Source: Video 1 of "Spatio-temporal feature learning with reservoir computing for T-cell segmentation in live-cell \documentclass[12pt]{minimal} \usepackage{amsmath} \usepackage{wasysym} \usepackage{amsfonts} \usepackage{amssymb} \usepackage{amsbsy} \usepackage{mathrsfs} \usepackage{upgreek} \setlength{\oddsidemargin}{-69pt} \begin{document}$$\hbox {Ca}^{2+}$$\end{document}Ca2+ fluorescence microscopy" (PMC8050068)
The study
The authors develop reservoir computing (RC), a type of recurrent neural network, to find cell borders automatically in calcium imaging of T-cells, and compare it with deep learning models. Jurkat T-cells were loaded with the cytosolic calcium indicators Fluo-4 and Fura Red; anti-CD3-coated beads were added after several seconds of imaging to stimulate them.

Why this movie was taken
It belongs to the single-object segmentation test and shows one representative Jurkat T-cell in the Fluo-4 channel (grey; Fluo-4 reports cytosolic calcium). The same cell appears twice at the top, with the predicted border from RC (left, orange) and from a standard U-Net that treats each frame independently (right, blue). The lower panels show the evolution of each method's predicted contours; their colour code is not stated. Imaging was at 40 Hz with 100-fold magnification; regions for this test were 128 x 128 pixels. No clock or scale bar is visible, and the movie's playback timing is not stated. Whether a bead lies in this region is not stated.

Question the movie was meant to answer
How does the cell outline predicted by each method behave from frame to frame?

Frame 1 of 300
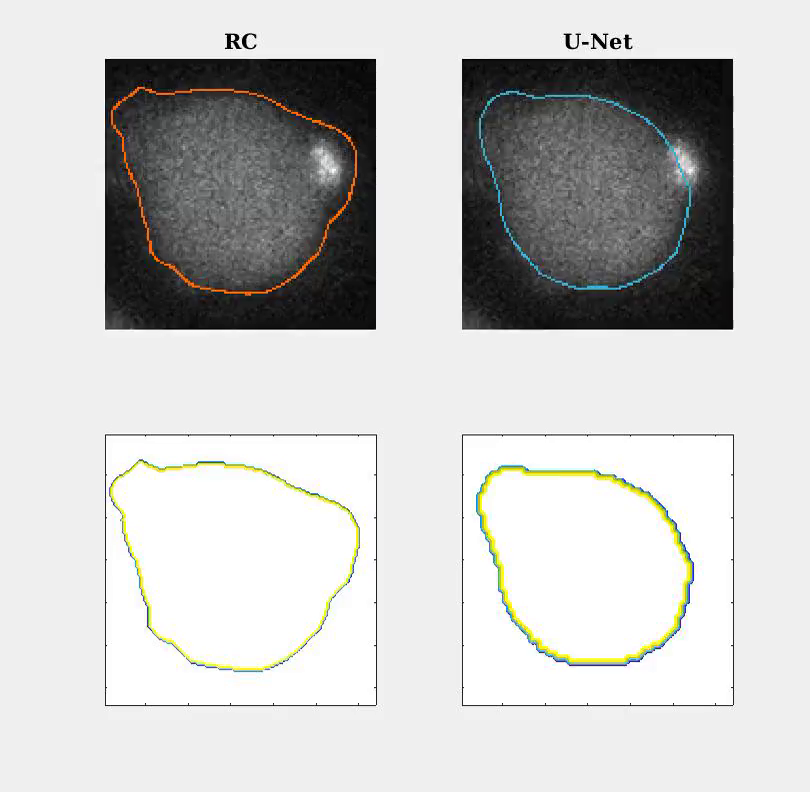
This Jurkat T-cell is a leukaemic helper-type lymphocyte that keeps its cytosolic calcium low by pumping the ion out across the plasma membrane and into the endoplasmic reticulum. From other work, when anti-CD3 engages the T-cell receptor complex, early kinase signalling activates PLCγ1; the IP3 it makes, with NAADP acting in the first seconds, releases stored calcium, and STIM-gated Orai channels then sustain entry. The earliest signals are small and brief, often near the membrane, so a border that drops the cell edge could lose them.

At this moment the cell shows moderate, fairly even Fluo-4 signal through its body, with no wave or gradient crossing it. Jurkat nuclei fill most of the cell and the dye usually enters them, which probably explains why no nucleus stands out. The exception is a compact bright patch at one flank. It could be a calcium-rich protrusion, dye trapped in an organelle, or an adherent bead or fragment; Fluo-4 alone, without the Fura Red ratio, cannot separate calcium from dye amount. RC counts the patch as cell, whereas U-Net cuts through it. Both include a dim lobe on the opposite side, possibly a thin protrusion. One frame cannot show whether the cell is stimulated.

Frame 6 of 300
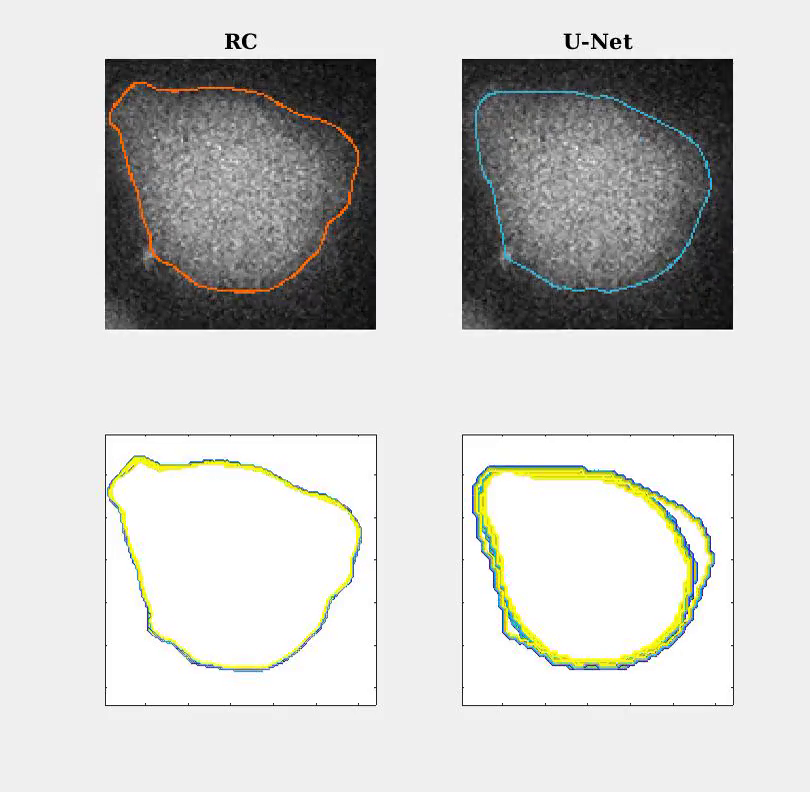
The cell's flank signal is short-lived: the bright Fluo-4 patch, more than twice as bright as the body at its peak, is gone by frame 2 and does not return here, while dim cytoplasm or a thin lobe remains. That weakens trapped dye or a firmly stuck bead. The frames are probably sampled about half a second apart, and T-cell microdomains last only about 64 ms in other work (PMC8906516), so one could have ended unseen. A bright fragment drifting past or out of focus fits at least as well.

The cell body looks brighter from frame 2, but the background lifts with it, so this is probably display rescaling after the patch vanished rather than a global calcium rise. A small spot on the opposite lower flank persists, as a tiny protrusion or debris.

Between frames 5 and 6 the flank loses about a third of its signal relative to the body, in one step. The images appear to be played in file-name order, so frame 6 probably lies some 20 s later and the flank thinned in between. RC's outline hardly changes. U-Net jumps outward at 6 just as the flank dims, so this is not cell spreading.

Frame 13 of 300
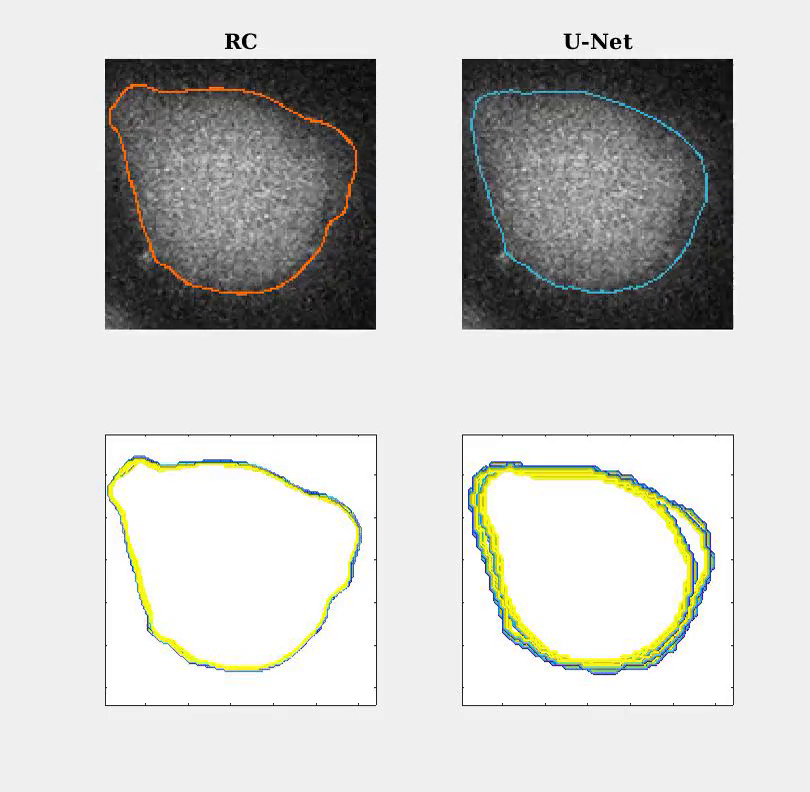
The T-cell holds steady: Fluo-4 stays broadly even, with no wave, new local hotspot or lasting rise, so calcium leak and clearance appear close to balance. The pixel grain reshuffles every frame, probably mostly photon noise from short exposures, and a real microdomain would have to stand out above it.

The dim flank remains throughout, probably thin or out-of-focus cytoplasm with less dye along the light path. At frame 12 alone it is nearly half as bright again relative to the body, and the small lower-flank spot is crisper. Both match frames 2 to 5, so frame 12 probably belongs to that earlier time, out of order, and is not a calcium signal or a focus shift.

At frame 12 U-Net drops the flank, then restores it, while RC keeps it. U-Net thus excludes the flank when its signal is strongest, so its jump does not follow the cell. The ordinary frames here probably span about 3 s, in which an actin-driven edge moving near 0.1 µm per second could cover only about 0.3 µm.

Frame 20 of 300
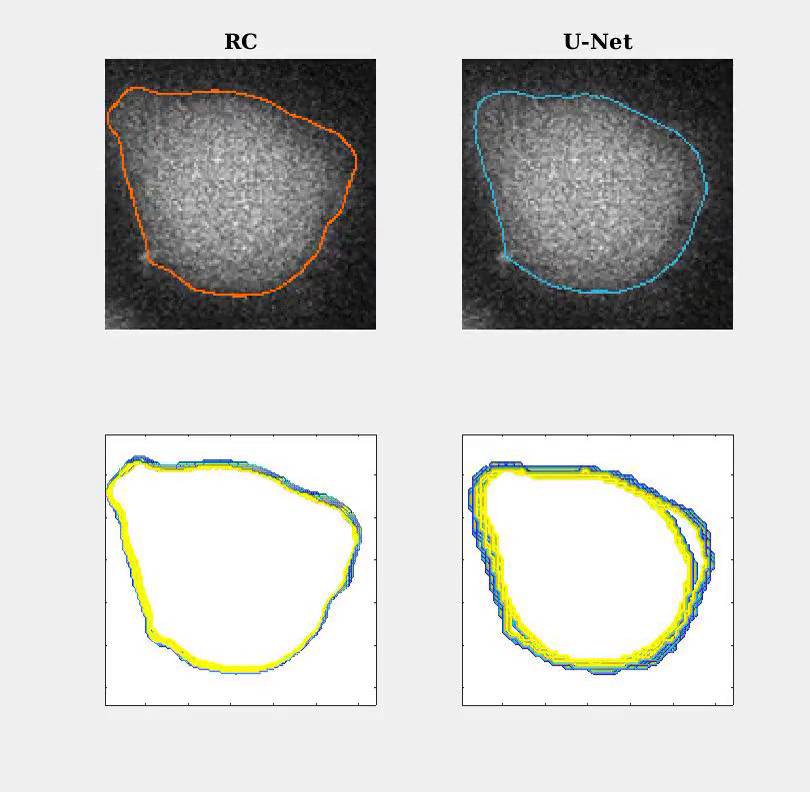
The T-cell stays in its quiet state: Fluo-4 shows no wave, hotspot or lasting rise, and the dim flank neither extends nor retracts. The signal fades gradually from the middle of the cell toward its edges, as expected for a rounded cell with less dye-filled cytoplasm along the light path at its margin. That fall-off need not mean lower calcium there, and it makes the membrane hard to place.

The small lower-flank spot keeps its position across these frames. A local calcium microdomain would need a continuing source to last this way, so a structure seems likelier, perhaps a short protrusion or attached debris. Jurkat cells carry microvilli too thin for light microscopy to resolve.

RC's outline shifts slightly outward to reach this spot and trims the upper margin a little, without matching cell movement. U-Net now keeps the dim flank throughout, so its earlier large jumps do not recur here.

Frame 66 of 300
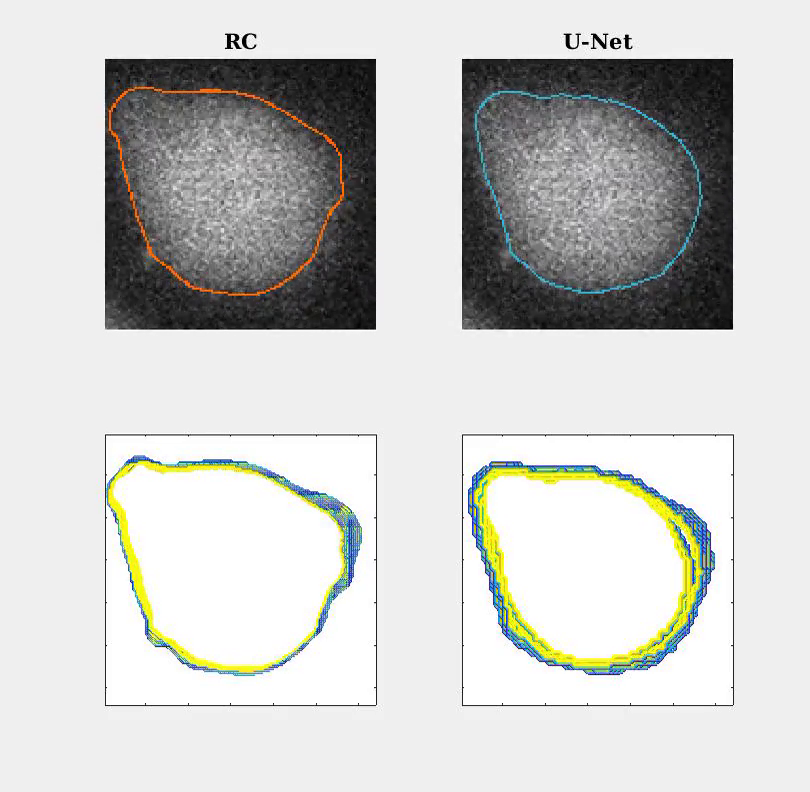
The T-cell remains quiet: Fluo-4 in the body stays broadly even, with no wave or lasting rise, so any receptor-triggered calcium response either has not begun or is too small to see.

The flank dims steadily while the body holds its signal, losing about a third of its relative brightness from the start of this interval to its end. If ordinary frames are half a second apart, that takes about 20 s, slow enough for a thin protrusion to withdraw; thinning, dye loss or a slow focus drift could look similar. At 23, 34, 45 and 56 the flank and lower spot return together for one frame, exactly 11 frames apart. They repeat the look of frames 2 to 5 and 12, so they are probably earlier images played out of order. They neither show local calcium release nor argue against a real withdrawal.

RC's outline creeps inward at the flank by about four to six camera pixels, in step with the fading signal, and ignores the single earlier frames. U-Net pulls inward at each of them, when the flank is brightest, and moves outward again afterwards.

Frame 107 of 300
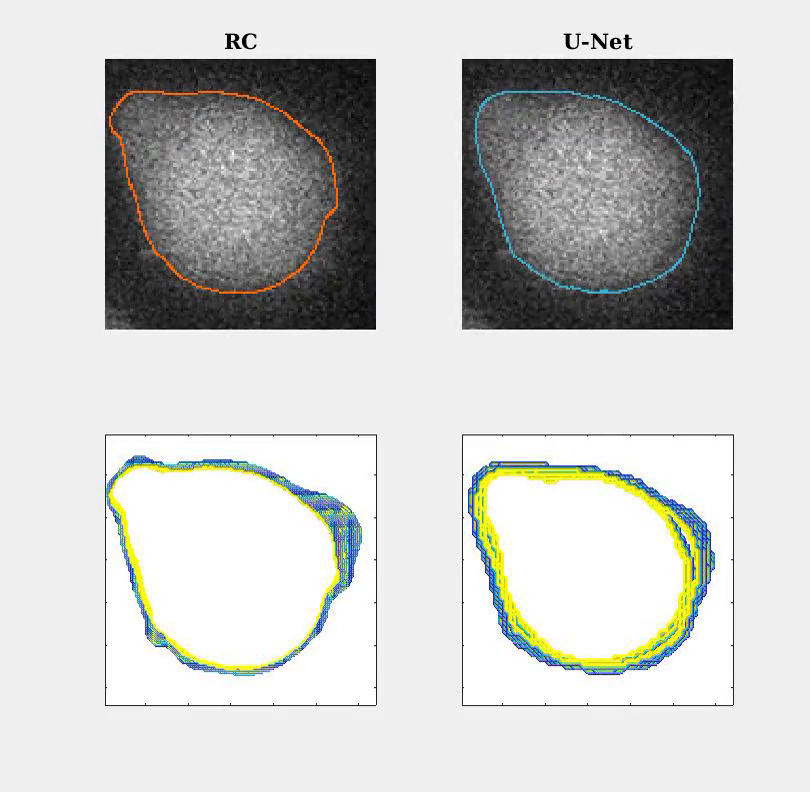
The T-cell still shows no calcium response: Fluo-4 remains broadly even, with no wave or lasting rise, and the main body keeps its shape over what is probably about 20 s.

The flank is still fading relative to the body, but much more slowly than before, and the lower spot and a faint glow farther off weaken with it. The flank and spot sharpen together at 67, 78, 89 and 100, each time for one frame and always 11 frames apart. Channels opening at random would not keep such a rhythm or light opposite sides of the cell together. Interleaved images from an earlier time explain it better than repeated focus changes, because each fits smoothly between the previous flash and the next.

The flank and spot seen in those frames therefore show the cell earlier, and cannot prove that the same structures are present in between. RC creeps a few camera pixels further inward, along with the fading flank. U-Net pulls inward at each earlier image, although the flank is brighter there. RC's drift could follow a slow withdrawal, but without a membrane marker that is not shown.

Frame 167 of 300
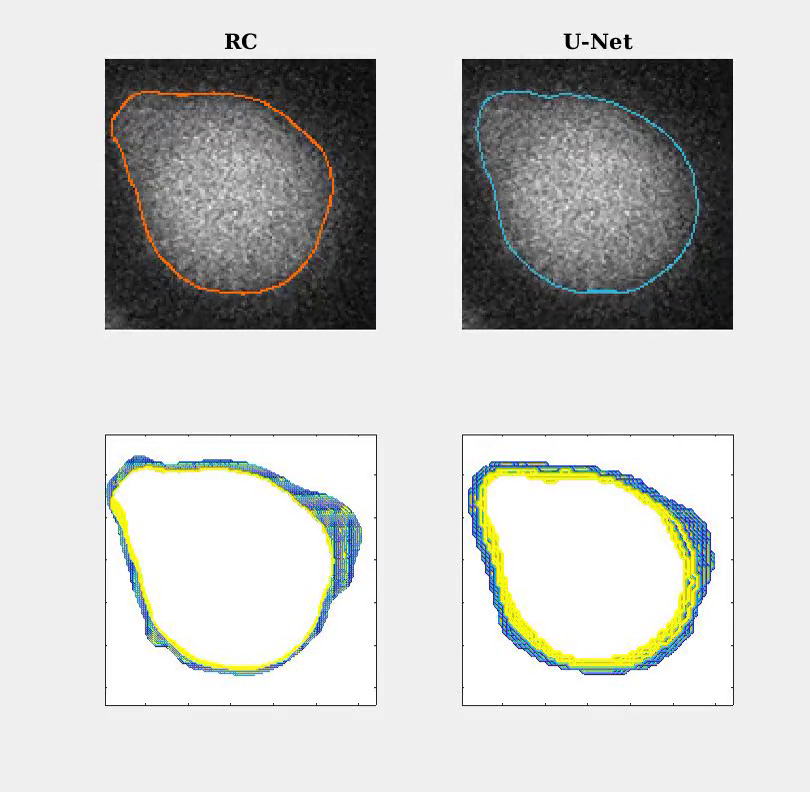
The T-cell still shows no lasting calcium response: Fluo-4 keeps a similar broad distribution, with no wave. Whole-body brightness dips at frames 157 and 161 and recovers within a frame or two. If ordinary frames are about half a second apart, a global calcium fall and recovery that quick is unlikely, and if brightness is scaled to the brightest pixel of each frame, one noisy pixel could cause it.

The flank keeps losing signal slowly. Flank glow and lower spot reappear together at 111, 122, 133, 144, 155 and 166, still every 11 frames. In each, the outer body is also brighter relative to the centre, as in the earlier flashes, so these are probably interleaved images from the first seconds of the recording and not calcium release.

RC has smoothed away its notch and moved about one to two camera pixels further inward at the flank. In the interleaved frames this leaves the flank glow and spot outside. U-Net again pulls inward there. Neither shift demonstrates membrane retraction at that instant, and RC omits dim cytoplasm that is visible in the interleaved images.

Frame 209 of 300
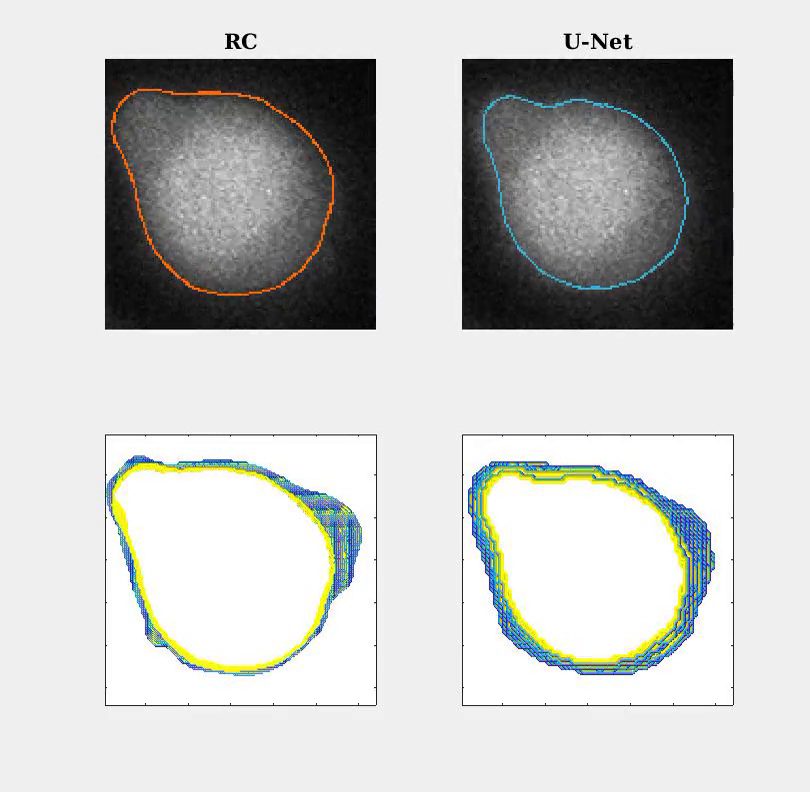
The T-cell now probably has a cytosolic calcium rise, the first lasting change in this movie. It is gradual: from about frame 183 the Fluo-4 body signal climbs over the background, and it levels off by about 204. Relative to the background and to the faint glow outside the cell, the body gains roughly two- to fourfold. With ordinary frames about half a second apart, the rise takes about 10 s, which suits store release followed by Orai entry. The background darkens and the grain weakens, as expected if stronger emission rescales the display.

The signal concentrates in a large, rounded centre. The upper lobe keeps about half the body's signal throughout, so it brightens too, while the outer margin lags. The centre may be the nucleus, which calcium and dye both enter, or the thickest cytoplasm. No bead or wavefront is visible, so T-cell receptor triggering is unproven.

At 177, 188 and 199 the flatter pattern with flank glow and lower spot returns for one frame, and the next frame is back on course. Pumps could not reverse such a rise and restore it so quickly, so these are probably earlier images played out of order.

RC's border changes little, while U-Net encloses about a tenth less area by the end, without demonstrated retraction.

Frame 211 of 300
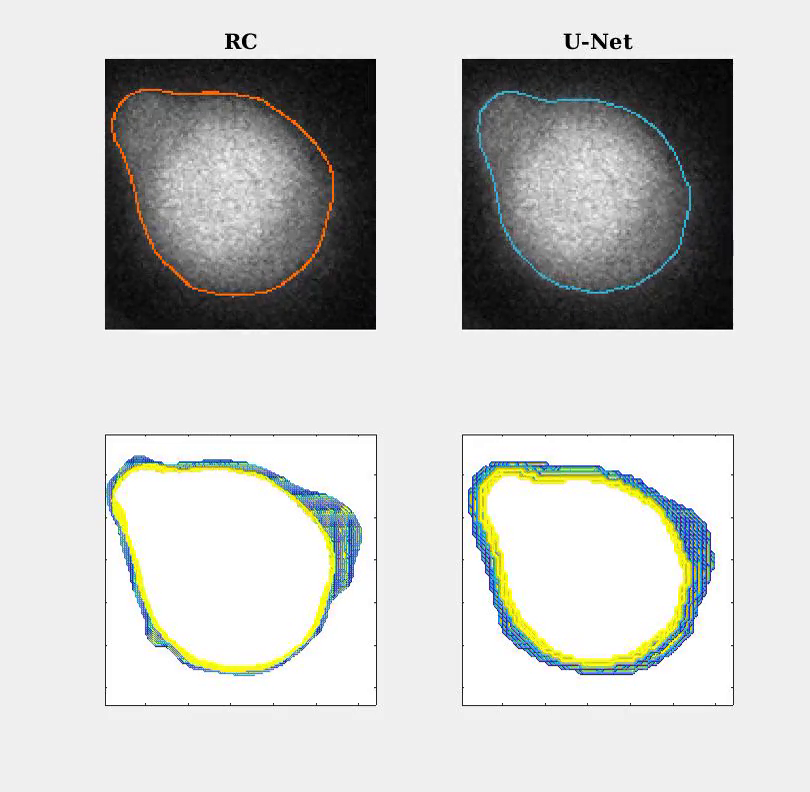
The T-cell keeps the bright, centrally weighted Fluo-4 signal suggesting raised cytosolic calcium, except at frame 210. There it shows the earlier flat pattern, with the lower spot sharp, coarse grain and a lifted background, as expected if weaker emission was stretched by the display. By 211 the centre is bright again. Frames 209 and 211 are probably only about half a second apart, and pumps could not empty and channels refill the whole cell in that time.

This flash comes exactly 11 frames after 199, as expected if earlier time points are interleaved by file name. Frame 210 then probably shows the cell long before its calcium rise, which makes the rise more credible. It also means that the flank glow and spot need not be present in the bright frames: a protrusion could really have withdrawn, or debris faded or left, by the later time.

RC's border stays almost fixed through both states. U-Net expands slightly from 209 to 211, without demonstrated spreading.

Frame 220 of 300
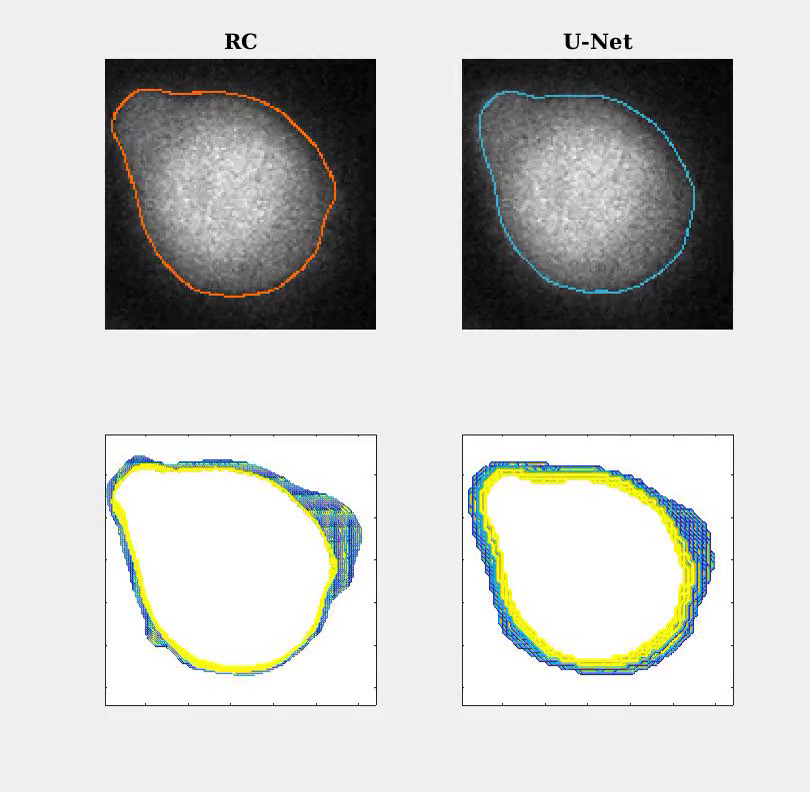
The T-cell holds its probable calcium rise: the Fluo-4 signal stays concentrated in the central region, with no wave, new hotspot or steady decline beyond frame-to-frame flicker. With frames about half a second apart, this stretch lasts around 4 s. In other work, anti-CD3 gives Jurkat cells a rapid rise followed by a sustained elevation (PMC3893272), and Orai entry balanced by pumps can hold such a level. A few seconds fit that, but cannot separate entry from store release that has not yet been cleared.

The bright region ends fairly abruptly toward the dim upper lobe and fades more gradually on the other sides. That could mark the nucleus or the thick cell body beside a thinner lobe. A stable difference like this probably reflects geometry or dye distribution, since free calcium would tend to even out between connected regions.

RC's border gains a slight corner at the flank, about one camera pixel outward, with a shallow dent below, but no Fluo-4-filled protrusion matches it. U-Net's margin continues to fluctuate without demonstrated cell movement.

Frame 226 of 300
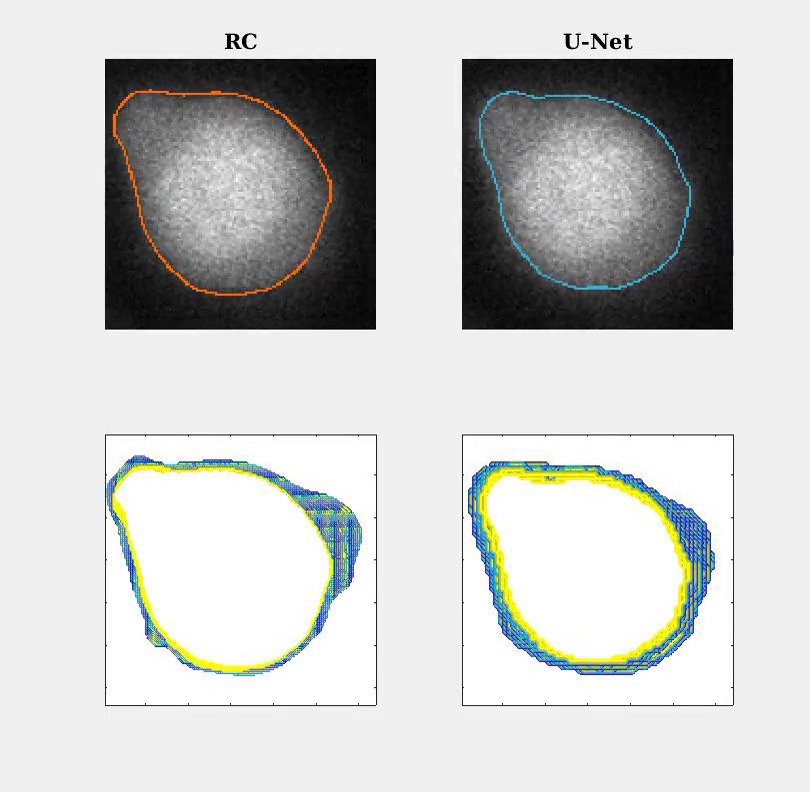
The T-cell sustains its probable calcium rise: Fluo-4 stays concentrated in the rounded centre from 222 to 226, with no wave or clear decay. The flat, noisy pattern returns at 221, 11 frames after 210, and is gone by 222, so it probably shows an earlier, lower-calcium state, not a cell emptying and refilling.

At the flash, the lower spot sits just outside the cell body, and a second faint glow lies farther off. In this laboratory's companion recording similar dim, round glows beside the cells are labelled as beads, so a bead at the edge of this region is possible, as is a neighbouring cell. If brightness is scaled to each frame, such dim objects fade from view as the cell's calcium rises, without retracting or leaving.

RC smooths away its flank corner and settles one or two camera pixels inward; U-Net also tightens slightly. Without a visible membrane, neither demonstrates retraction.

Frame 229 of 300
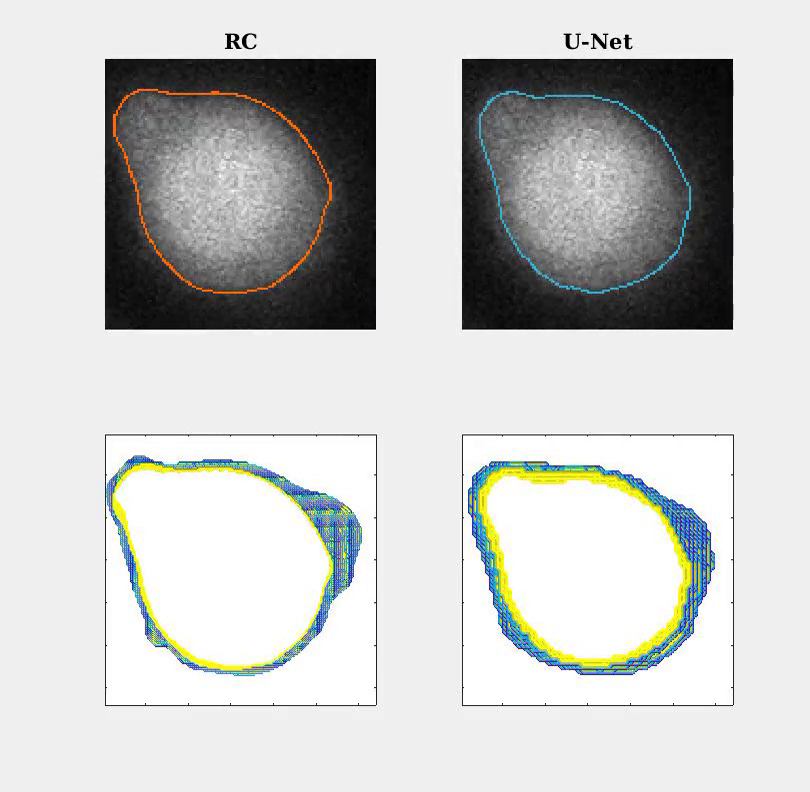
The T-cell keeps its probable calcium rise with little visible change: Fluo-4 stays centred in the rounded body, the upper lobe stays dimmer, and no wave or hotspot appears. The centre looks slightly less bright against the margin at 229, but this is no larger than earlier flicker, so it is not evidence that calcium is being cleared.

A steady signal need not mean steady calcium. Fluo-4's nominal Kd is 0.345 µM, though a measured value of 1.76 µM was judged closer to those in living cells (PMC5072694). With the low value a stimulated cell's dye would be partly saturated and further changes compressed; with the high one it would still report them. Scaling brightness to each frame could hide changes in either case.

RC regains its small flank corner, with a shallow dent below, and U-Net's upper margin dips at 227 and 228, then straightens while its lower edge shifts outward by a camera pixel or two. The Fluo-4-filled body shows no matching protrusion or retraction, so both probably reflect an uncertain, dim margin.

